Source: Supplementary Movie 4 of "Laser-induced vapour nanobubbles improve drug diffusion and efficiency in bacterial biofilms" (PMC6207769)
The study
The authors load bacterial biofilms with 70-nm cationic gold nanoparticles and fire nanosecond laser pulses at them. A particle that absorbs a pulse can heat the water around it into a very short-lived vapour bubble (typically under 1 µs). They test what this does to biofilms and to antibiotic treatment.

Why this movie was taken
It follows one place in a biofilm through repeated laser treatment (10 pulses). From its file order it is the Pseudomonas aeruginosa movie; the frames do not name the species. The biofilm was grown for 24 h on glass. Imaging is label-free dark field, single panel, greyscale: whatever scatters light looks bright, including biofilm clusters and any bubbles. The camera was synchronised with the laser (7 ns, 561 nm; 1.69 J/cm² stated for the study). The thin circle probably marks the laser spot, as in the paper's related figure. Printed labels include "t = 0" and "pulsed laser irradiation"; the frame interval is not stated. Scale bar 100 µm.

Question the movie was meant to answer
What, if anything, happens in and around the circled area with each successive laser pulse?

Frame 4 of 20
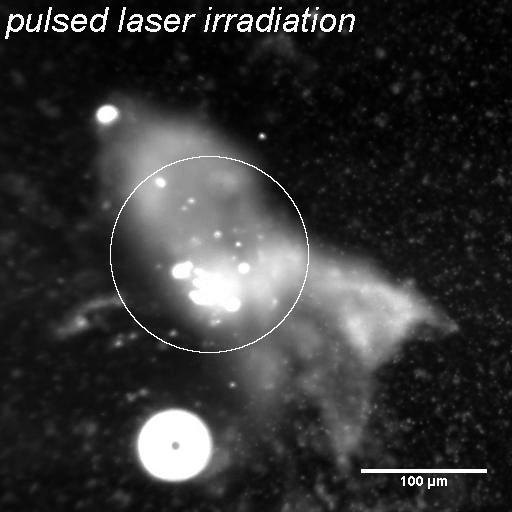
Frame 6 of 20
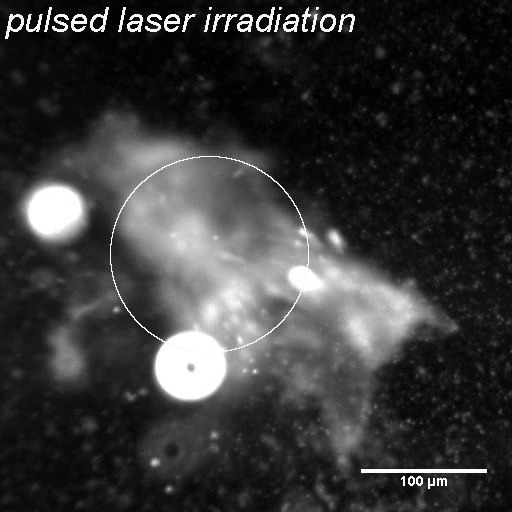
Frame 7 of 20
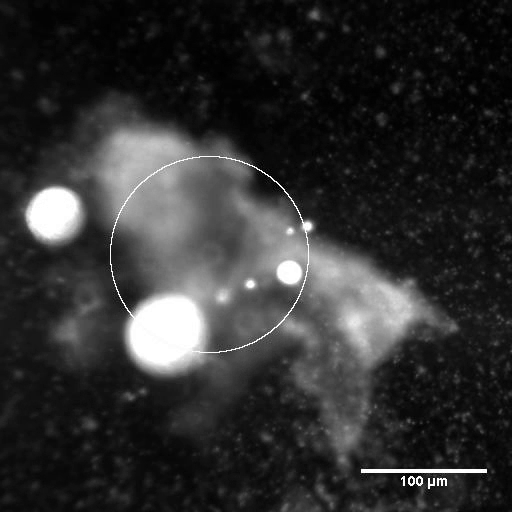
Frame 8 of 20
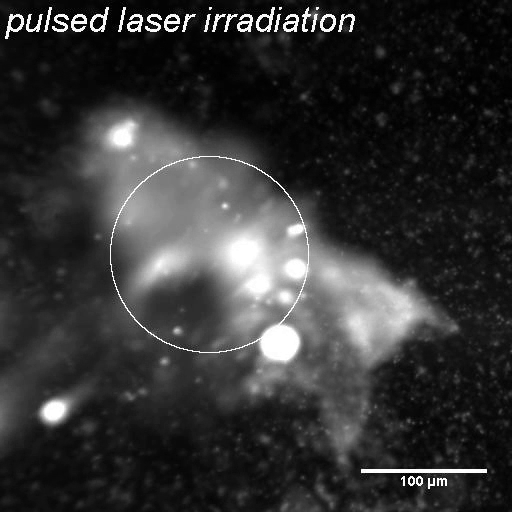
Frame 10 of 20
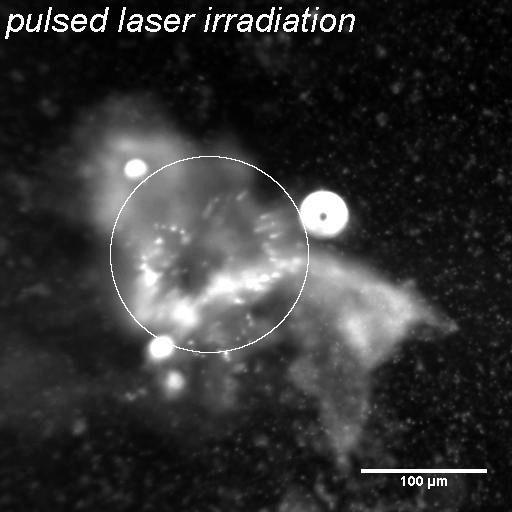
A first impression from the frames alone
The plume coincides with loss of the largest gas body, which may have powered it. Frame 7 has a body of about 60 µm straddling the lower rim. In frame 8 it is gone, a hollow of about 55 µm overlaps its site, and a plume reaches more than 100 µm outward on roughly that side, carrying a tailed gas body. No other pulse throws material this far. Asymmetric collapse or splitting of a gas cavity is known to drive jets. I infer that leftover gas may act as a secondary, directional actuator much larger than a single-particle bubble. Against this, large bodies inside the spot at later pulses (frames 14, 16) gave no plume, so rim position or an already depleted loose fraction must matter.

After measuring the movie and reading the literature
Long biofilm plumes do not need leftover bubbles
A large leftover bubble vanishes from the spot's edge as biofilm is flung out at the fourth laser pulse, but in both movies the first pulse, with no bubble yet present, also throws material more than 140 µm, so the leftover bubble is not shown to power the plume.

The test that would decide this, fast filming with and without a gas body at the rim, cannot be run on this movie. Cause is therefore untested, and the looser tests available mostly go against the proposal.

The first reader saw the fourth pulse correctly. A gas body about 67 µm across straddles the lower rim in frame 7 and is gone in frame 8. A hollow of about 61 x 49 µm overlaps its site, centred 19 µm inward, and debris streams to the lower left with a tailed gas body. The view was steady.

It is not true that no other pulse throws so far. Measured around the whole circle with gas bodies masked, the fourth pulse reaches 148-149 µm beyond the rim. The first reaches 146 µm over a similar or slightly larger area, the second 148-150 µm, and the eighth 162 µm over a much smaller patch. Before the first pulse there was no gas body. The S. aureus movie also throws a clump about 158 µm out at its first pulse. So 2 of 2 first pulses make long throws without leftover gas.

Losing a rim body does not reliably give a long throw. Three rim bodies of 28 µm or more left their sites at a pulse (4, 5 and 6). Only pulse 4 had reach above 100 µm; pulse 5 reached 81 µm and pulse 6 nothing. Gas sites empty often, in 6 of 8 testable pulses, though some bodies may only have moved. Faint discs at three old sites suggest, but do not prove, that exposures begin just before the pulse acts.

Some measurements favour the proposal. The tail of the ejected body points to within 3-13 µm of the lost body's centre and misses the spot centre by 35-51 µm. But the hollow in the biofilm lies 6-19 µm from that line, so a fresh burst there would look alike. Pulses 2 to 4 all pair far throws with an emptied gas site. The eighth pulse's patch also spoils a simple story of used-up loose material.

My best account is fresh vapour bubbles throwing loose, gold-loaded biofilm, with leftover gas optional. The authors already suggest that micron-sized bubbles, likely from clumped gold, cause the wider disruption. Elsewhere, overlapping laser bubbles jet, whereas pulses meeting persistent gas bubbles gave no jet. What remains for this one cluster is that leftover gas is often cleared by later pulses, with possible steering at a single pulse.

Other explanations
R1. The rim gas body collapsed or split and steered or strengthened the pulse-4 plume: about 20%, n = 1. For: the tailed body's axis passes 3-13 µm from the old body's centre but 35-51 µm from the spot centre. Against: it passes 6-19 µm from the hollow, so a fresh burst in biofilm there gives the same line; rim bodies at pulses 5 and 6 emptied with reach 81 µm and none. The plume texture itself is too weak to locate a source (coherence 0.21).
R2. The gas body was carried off, dissolved or broken up by the burst and did no work: about 18%. For: bodies shift between frames without a pulse (frames 6-7, about 33 µm if the same body); bodies at pulses 9 and 10 seem displaced. Against: saturated-body volume falls from 210 to 51 thousand µm3 from frame 7 to 8, so displacement within view is not enough; saturation makes this rough.
R3. Drift, focus or splicing: under 2%. Arms are static to 0.3 px and the hollow site is still dark in frame 9.

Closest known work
PMC6207769 (source, opened): same movie; already proposes that micron-sized bubbles cause the wider disruption. Left over: leftover gas acting at a later pulse, which is unproved here.
PMC4263672 (opened), nearest on pulse-to-pulse memory: laser bubbles in water and gels; overlapping bubbles jet strongly, while pulses that met persistent gas bubbles gave a deformed cavity and no jet. Differs in optics and has no biofilm. It leans against the proposal.
PMC12547827 (opened): air bubbles in pits change microjet speed and can collapse with a shock near a cavitation bubble; mm scale, no biofilm.
PMC6571820 (opened): same group, graphene-dot bubbles deform P. aeruginosa biofilm with one pulse.
Not opened, abstracts only: PMC12648606 (ultrasound microbubbles and S. aureus biofilm), PMC8940933 (laser cavitation in root canals), PMC11697795 (shock-driven jet through a second bubble).
What is left as new is only gas bodies fading or moving at later pulses, including outside the beam, in gold-loaded biofilm.

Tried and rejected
1) Reach from all diffuse gain: lasting debris and halos hid differences between pulses.
2) The sector-limited far-band test gave zero at pulses 6-10, but it left out the upper right, where the pulse-6 rim body sat. Repeated over the full circle: pulse 6 is still empty, but pulse 8 is not. My earlier statement that all late pulses had zero far gain was wrong.
3) Plume texture direction: too weak.
4) Movie 5 circle fit was visibly off; fixed boxes used instead. Movie 5 rim-body readings in a check were on target, contrary to my first draft, and agree with a check.
5) Gas volumes: rough, owing to saturation and biofilm glare.
6) The round-body filter of a check drops merged bodies, such as the pair before pulse 7.

